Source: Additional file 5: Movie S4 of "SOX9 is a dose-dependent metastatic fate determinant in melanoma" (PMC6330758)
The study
The authors change the levels of the transcription factors SOX9 and SOX10 and the scaffolding protein NEDD9 in human melanoma cell lines, and test growth, invasion, metastasis and migration.

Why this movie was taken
It is one of five movies, one per treatment, of a scratch-wound assay. A375 cells (also called A375M in the paper) were grown to about 90% confluence and a gap of about 1 mm was scratched with a pipette tip. The cells here carry an shRNA that knocks down SOX10 plus a lentivirus that overexpresses SOX9. Lifeact-mCherry (red) labels the actin cytoskeleton. Single-channel widefield imaging, 10X objective, one frame every 5 min for 450 min (7.5 h). There is no printed clock and the wound border is not marked. The scale bar is unlabelled; it is probably 50 µm, as in the matching figure.

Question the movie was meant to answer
What shape do cells with this treatment have, and how do they move, if at all, relative to the wound?

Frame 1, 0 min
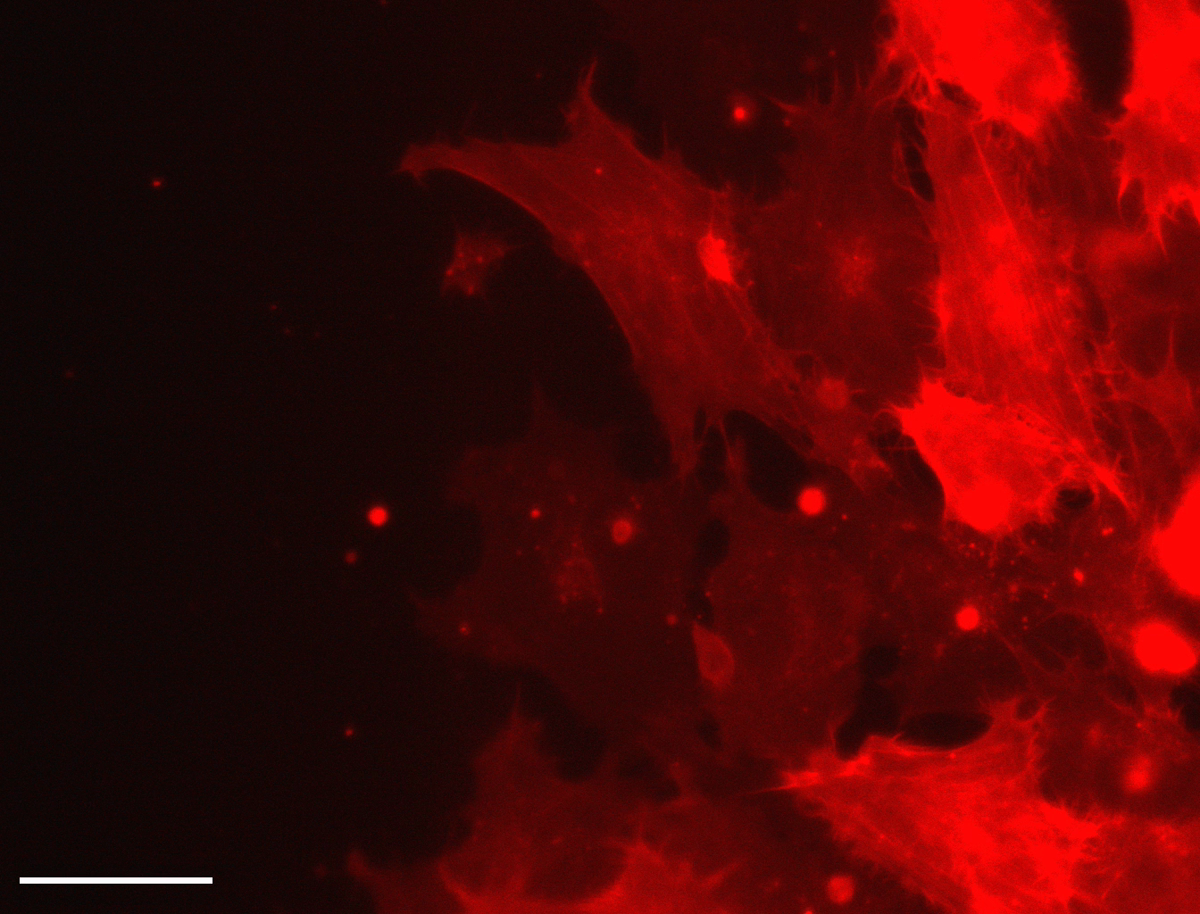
These A375 melanoma cells face a scratch that has removed their neighbours, leaving open substrate beside a still crowded sheet. Normally, a cell released from contact on one side polymerises actin there, pushes out a lamellipodium, anchors it through integrin adhesions, and uses myosin contraction along stress fibres to haul its body forward and release its rear. Here SOX10, a regulator of melanocyte-lineage identity, is knocked down and SOX9 is overexpressed. The movie tests whether that transcriptional switch changes the actin architecture and lets cells enter the gap. Lifeact-mCherry binds F-actin, but brightness differences between whole cells probably reflect reporter expression and cell thickness more than actin content.

At the start, the cells are broadly spread and strongly adherent. Long parallel stress fibres cross the elongated cell behind the margin, and short spikes, either filopodia or retraction fibres, fringe many edges and bridge to neighbours. The most prominent border cell, well over 100 µm long if the bar is 50 µm, extends a tapered arm into the wound; its smooth concave flank suggests an edge under tension between adhesions. Dimmer, flatter cells also border the gap, without an obvious ruffling front. A single frame cannot tell whether the arm is advancing, holding or retracting.

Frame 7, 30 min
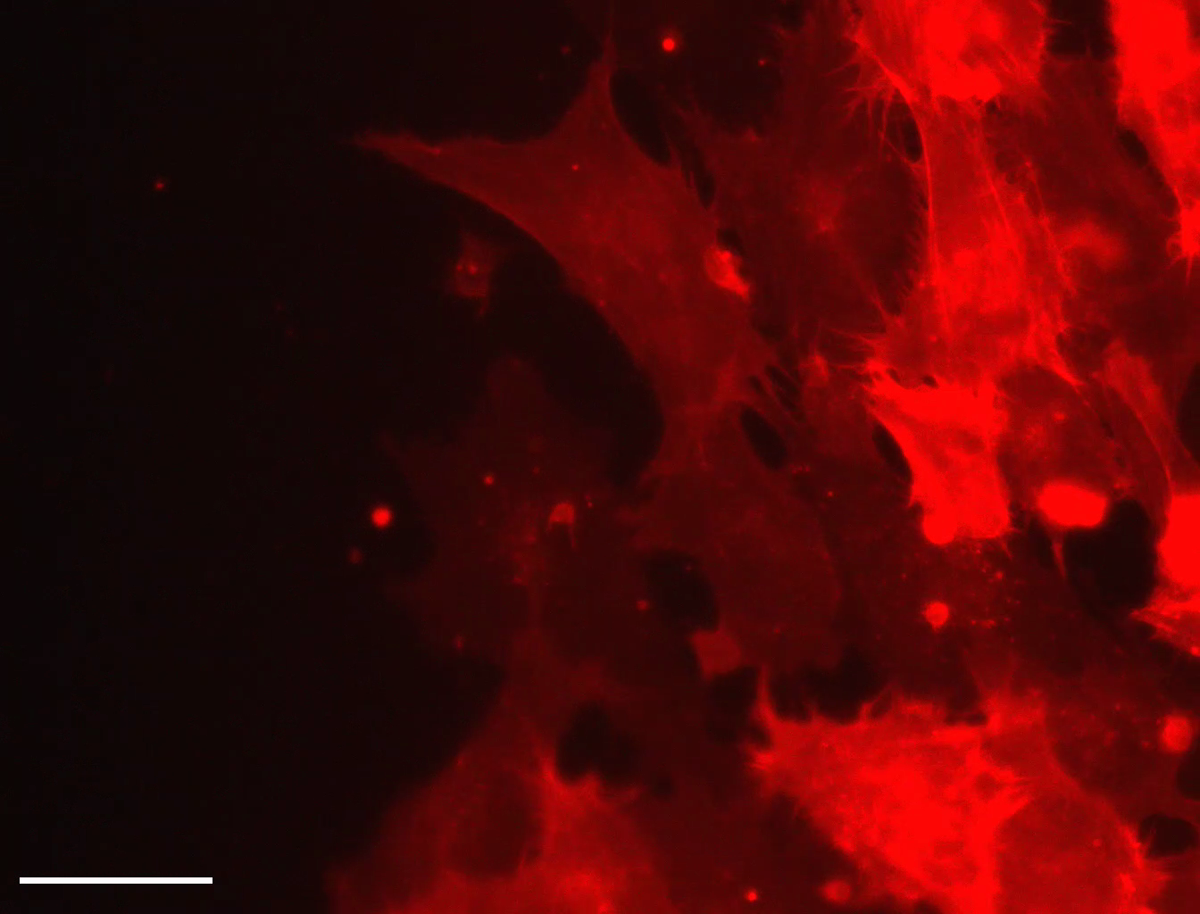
The sheet has begun to enter the wound, with protrusion and body movement coupled differently from cell to cell. The prominent border cell's arm was advancing: its tip gains roughly 12 µm, mostly in the first 15 min, then holds while a second, lateral point also lengthens. Its body barely follows, so the cell is stretched between anchored points; the arms' concave flanks suggest myosin tension, and gaps open where it meets the cell behind.

The dim, flat cell beside it does migrate. Its front extends and its internal puncta shift toward the wound by a similar distance, probably using a broad, thin lamellipodium too faint to show ruffles.

Behind the margin, a bright cell draws in its side away from the wound and narrows, while its wound-facing side edges forward, consistent with rear release. A compact, bright body, possibly a rounded, weakly attached cell, moves about 40 µm, leaving open space beside it. No rapid collective advance is visible yet.

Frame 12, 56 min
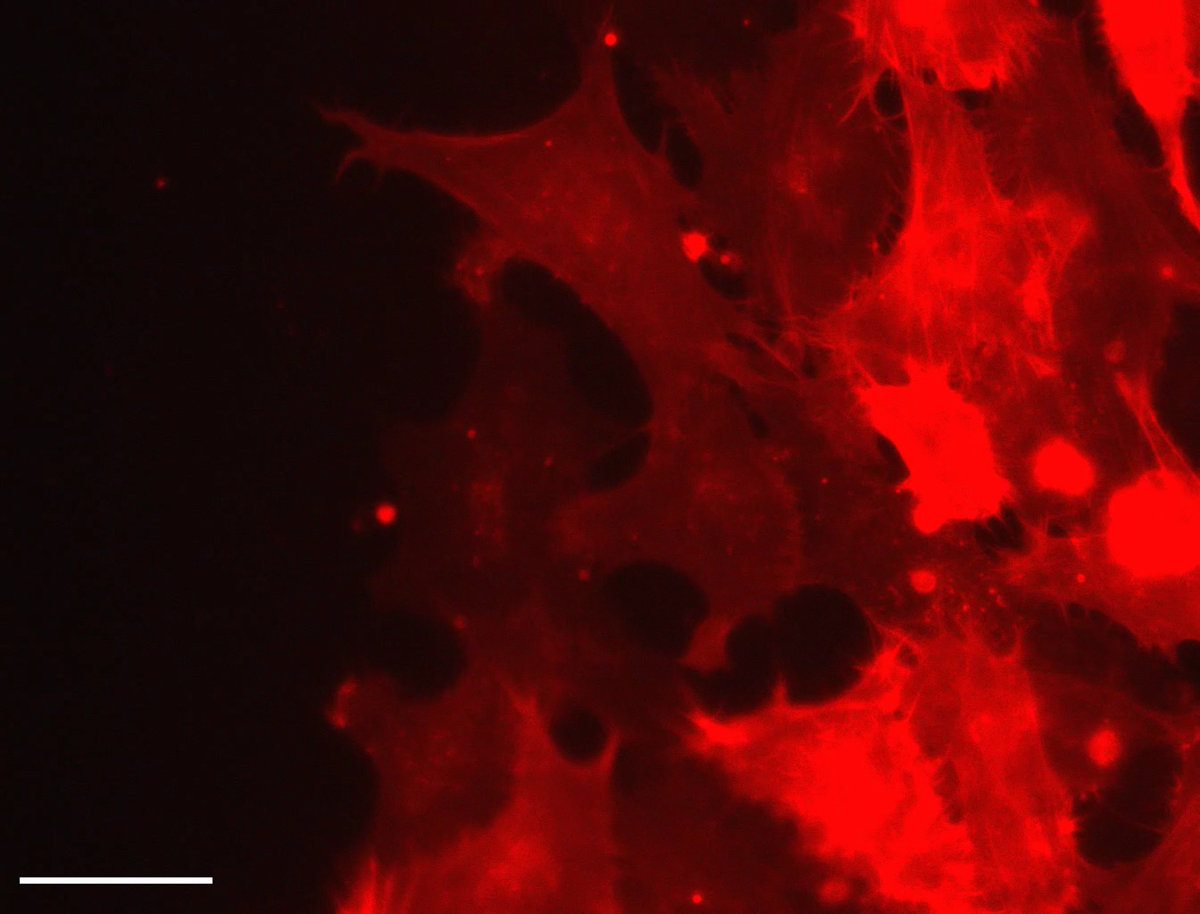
Several cells now push toward the wound independently, and the sheet pulls apart between them. The lower border cell shows this best: a blunt lobe tipped by concentrated F-actin, probably a ruffle, advances about 20 µm from 40 to 56 min. The dim, flat cell spreads until it touches the prominent border cell's flank, enclosing a bare pocket.

That prominent cell stays poorly coupled. Its arm tip held, forked by 46 min, then lengthened again only near the end, while its body hardly moved. The brighter concave edge between its two points fits an actin bundle under tension.

Behind the margin, a cell spreads a spiky-edged sheet over bare substrate, roughly 30 µm toward the wound. Elsewhere, gaps widen and fine actin strands bridge separating neighbours, as expected if traction exceeds weak cell–cell adhesion. The compact bright body shifts only about 10 µm, so its earlier displacement was not sustained.

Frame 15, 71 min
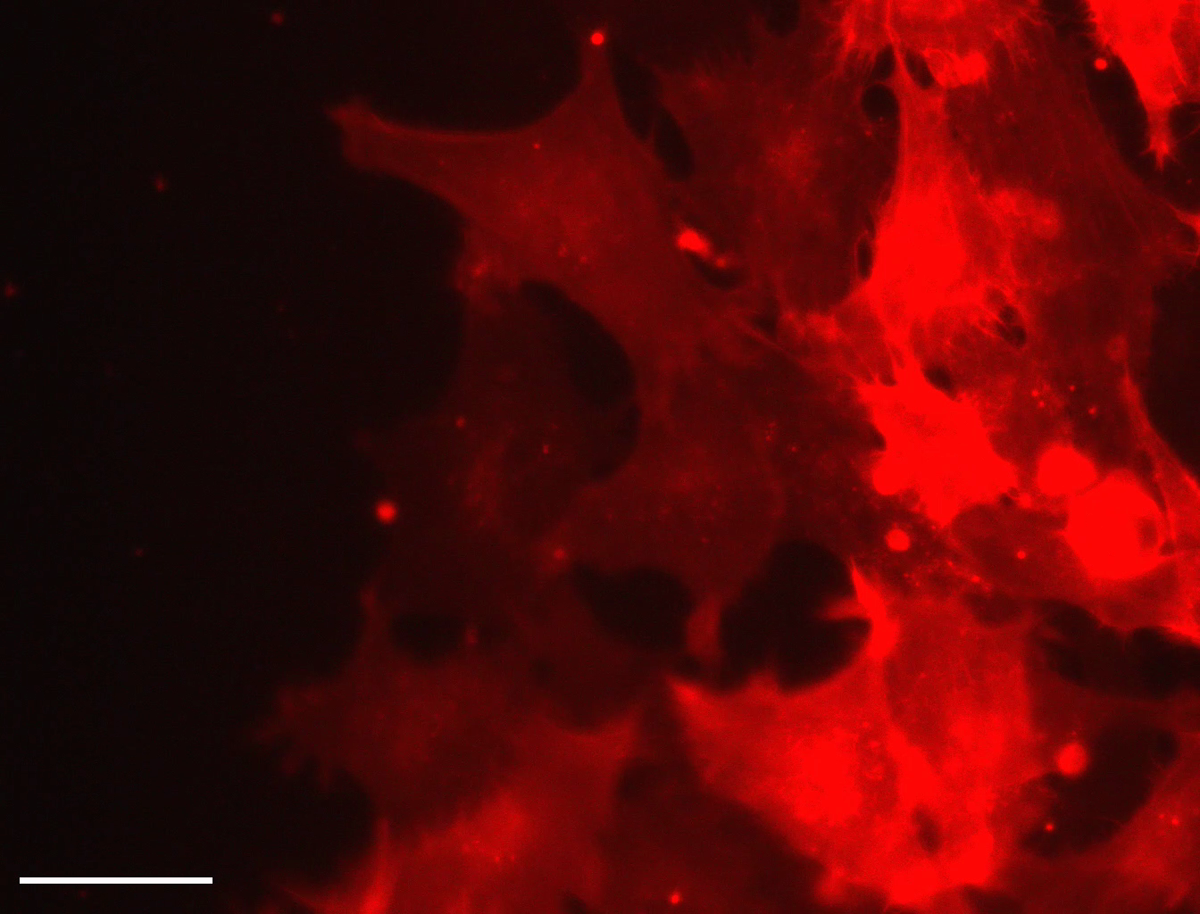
The border cells now protrude and fill the spaces between them, though each keeps its own pace. The lower border cell leads: its front gains another 15–20 µm, and its concentrated F-actin tip gives way to a broad, fringed edge, probably a local ruffle becoming a spreading lamella. Small pockets behind and beside it narrow or close, so the gap widening noted earlier is not a one-way trend.

The prominent border cell reorganises rather than advances. Its fork merges into one blunt end, the tip slips back a few micrometres, and its body shifts about as little toward the wound.

Behind the margin, one spindle cell's tapered tail shortens by nearly 20 µm between 61 and 66 min, as expected when a strained adhesion lets go under myosin tension. A spiky neighbour becomes narrower and brighter, probably thickening as it contracts. Further down, another cell loses fine strands beside a hole and pushes out pointed processes there.

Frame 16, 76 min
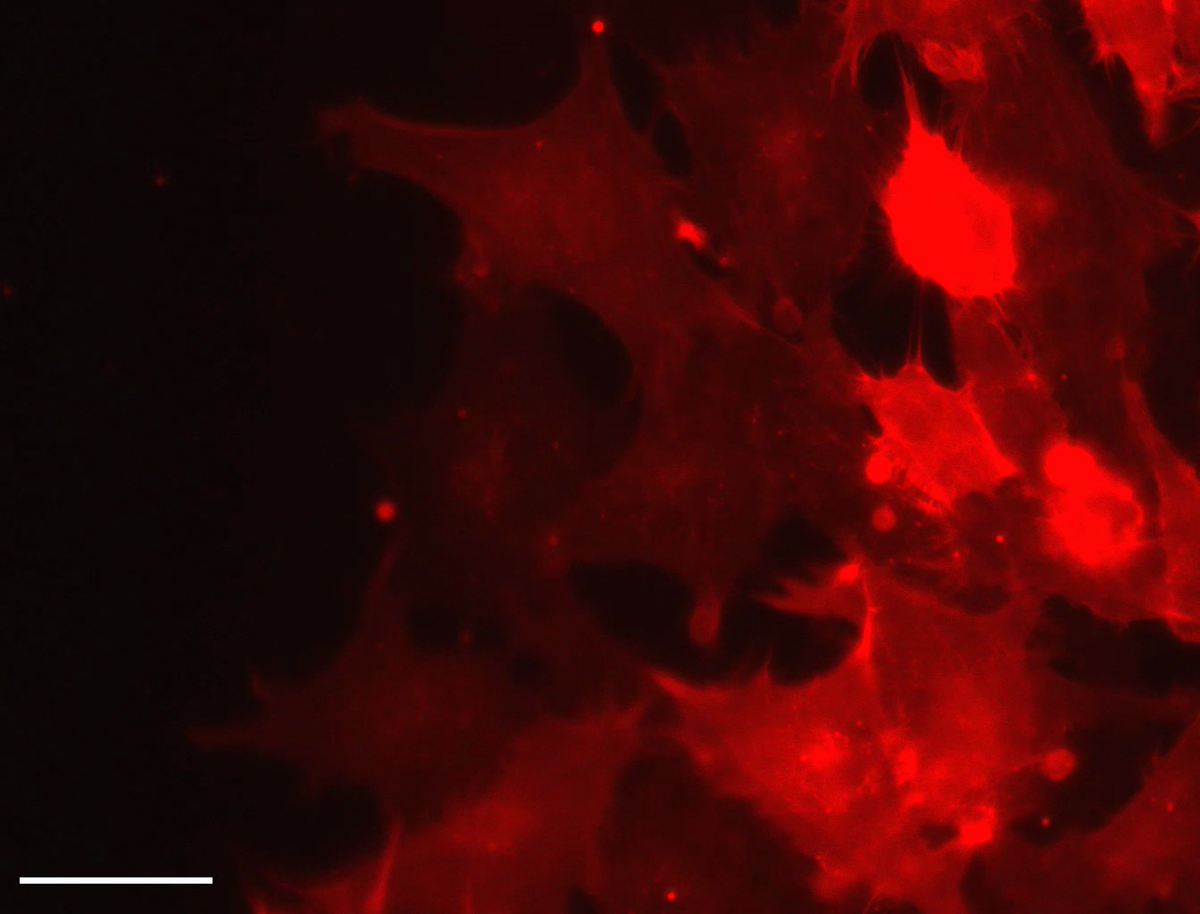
A cell behind the margin gives up its spread shape within five minutes. The spiky cell that had been narrowing and brightening since about 66 min pulls in its lower end by about 20 µm and its side process too, becoming a compact ovoid body that keeps one long upper tail. Thin actin strands still tether it to the smaller spiky-edged neighbour beneath it across newly bared substrate, probably retraction fibres left where adhesions held as cortical myosin contracted. Mitotic rounding is one explanation, but so is a contractile release before re-spreading; without a DNA marker, only later frames can separate them. The field as a whole darkens by about a fifth, so the dimmer look of the neighbour beneath does not show that it thinned.

At the wound, the lower border cell gains roughly 20 µm more, but its broad fringed front now ends in narrow points, so protrusion has become focused rather than sheet-like. The cell below it also extends. Further back, another cell pushes a pointed process about 15 µm across a hole toward the wound. The prominent border cell barely changes.

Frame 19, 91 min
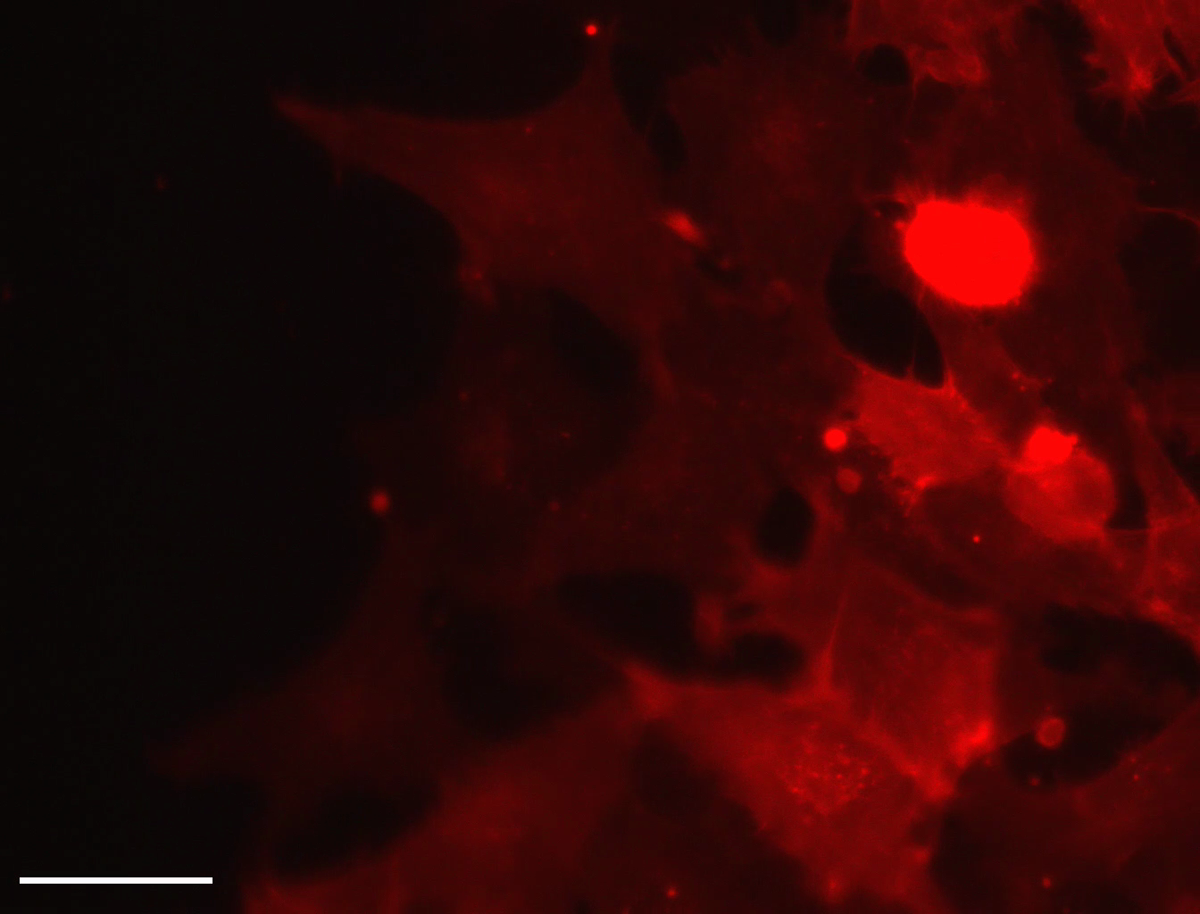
Border cells now turn protrusion into displacement to different degrees. The lower border cell actually translocates: its front gains roughly 10 µm, mostly from 81 to 86 min, its narrow points merge into a broad taper, and small pockets behind it widen into one gap as its rear lets go. The prominent border cell again only extends. Its blunt arm tip sharpens and advances about 12 µm in the same five minutes, then stalls, while its body stays nearly fixed.

Behind the margin, the rounding cell loses its upper tail by 81 min and stays a compact ovoid fringed with short fibres. Fifteen minutes without re-spreading makes a brief contractile release less likely, but mitosis remains unproven. Nearby, a larger round cell that has moved wound-ward from deeper in the sheet now touches the small compact body. The larger cell dims somewhat more than its neighbours and becomes a smooth oval, probably thinning as it flattens, while the compact body stays bright and rests against its side; they are two separate bodies.

Lower down, the pointed process fans into several fingers, then bridges the hole and splits it, as protrusion at a free edge would.

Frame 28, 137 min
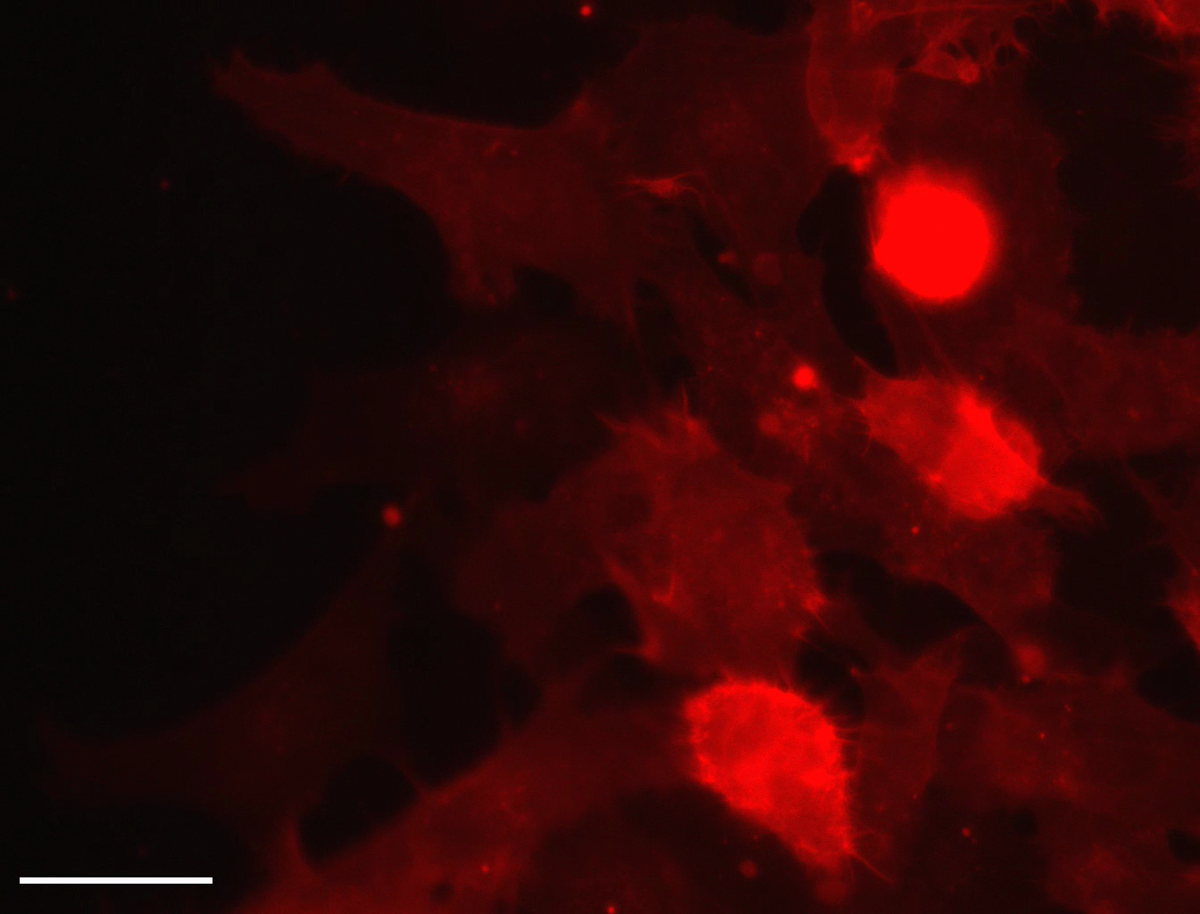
Directed movement is no longer confined to the border. Behind the margin, the cell that fingered across the holes now migrates through them toward the wound: its front spreads over the bare patches while its rear comes forward about 45 µm, roughly 1 µm/min. Bright, spiky F-actin foci along the retreating rear, and the gap opened behind it, suggest myosin-driven release of adhesions.

The lower border cell's front gains nearly 30 µm and its body follows, though a long tail still lags. The dim cell also extends a broad front, and the pocket beside it largely fills. The prominent cell becomes more polarised: its side point withdraws about 12 µm while its main arm gains nearly 20 µm and broadens, but its body lags.

The earlier rounded cell is now smoother and nearly spherical after an hour, strengthening the case for mitosis, though no division is visible. Beneath the migrating cell, a second cell abruptly contracts between 131 and 137 min into a bright, fringed ovoid; whether it will divide or re-spread is unresolved.

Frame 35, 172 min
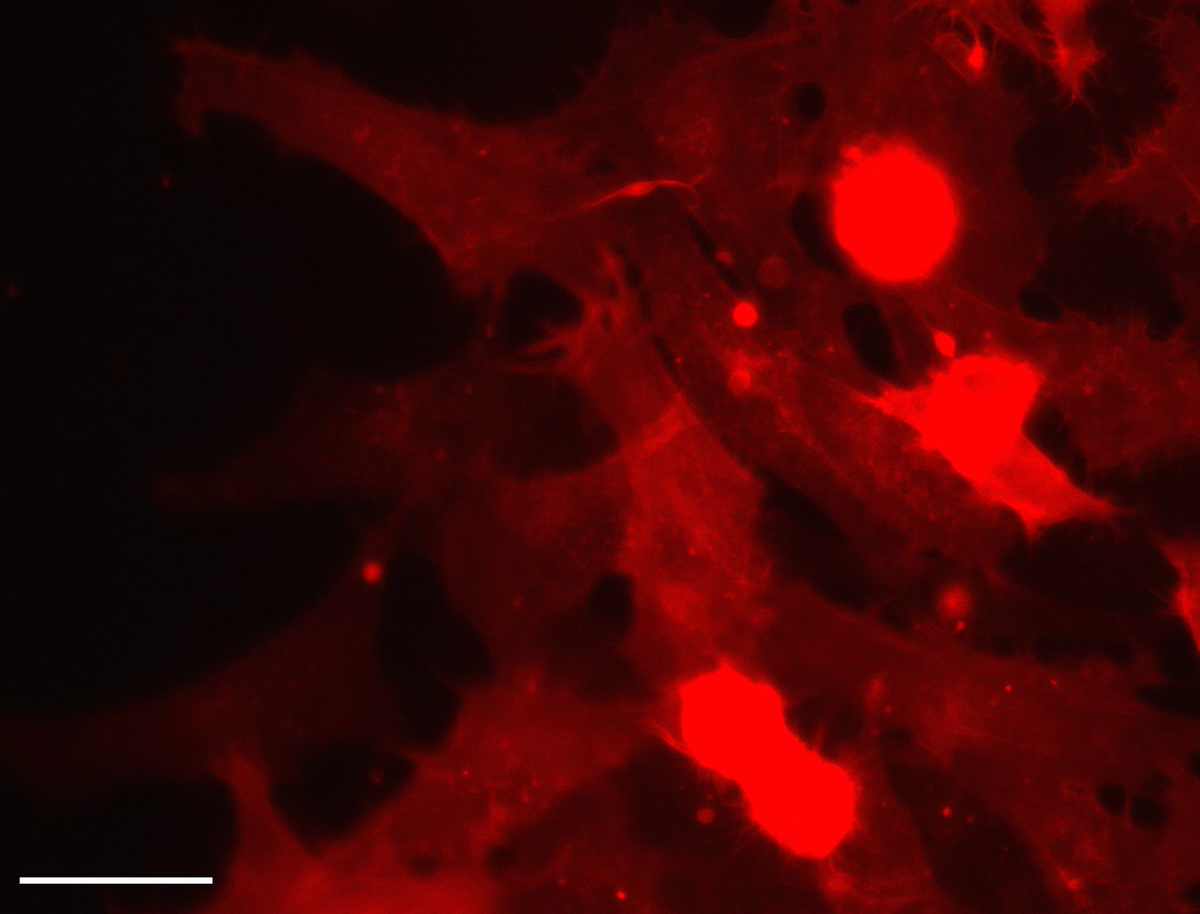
Cell division now proceeds beside migration. The cell that contracted between 131 and 137 min keeps a spiky fringe at 152 min, becomes a smoother, rounder ovoid by 157 min, then pinches into two similar lobes by 162 min. This is cytokinesis, with an actomyosin ring probably drawing in the furrow; the lobes remain joined. The older spherical cell stays round with no furrow about 95 min after it began contracting, so mitotic delay or detachment now competes with normal mitosis. The spiky cell and the round cell lying over it form one compact bright mass by 152 min. By 167 min two outlines show again: a small rounded body above and an elongating, spiky cell below. Overlap of two neighbours explains this mass at least as well as contraction or division.

The migrating cell narrows as its front gains roughly 35 µm, fingers probing a gap, while its rear still adheres. The dim border cell's front advances about 15 µm, and the lower border cell's leaves the field. The prominent cell's arm gains about 10 µm and fans at its tip, but its body lags. Brightening everywhere at 172 min is an exposure or display change lasting one frame, not added F-actin.

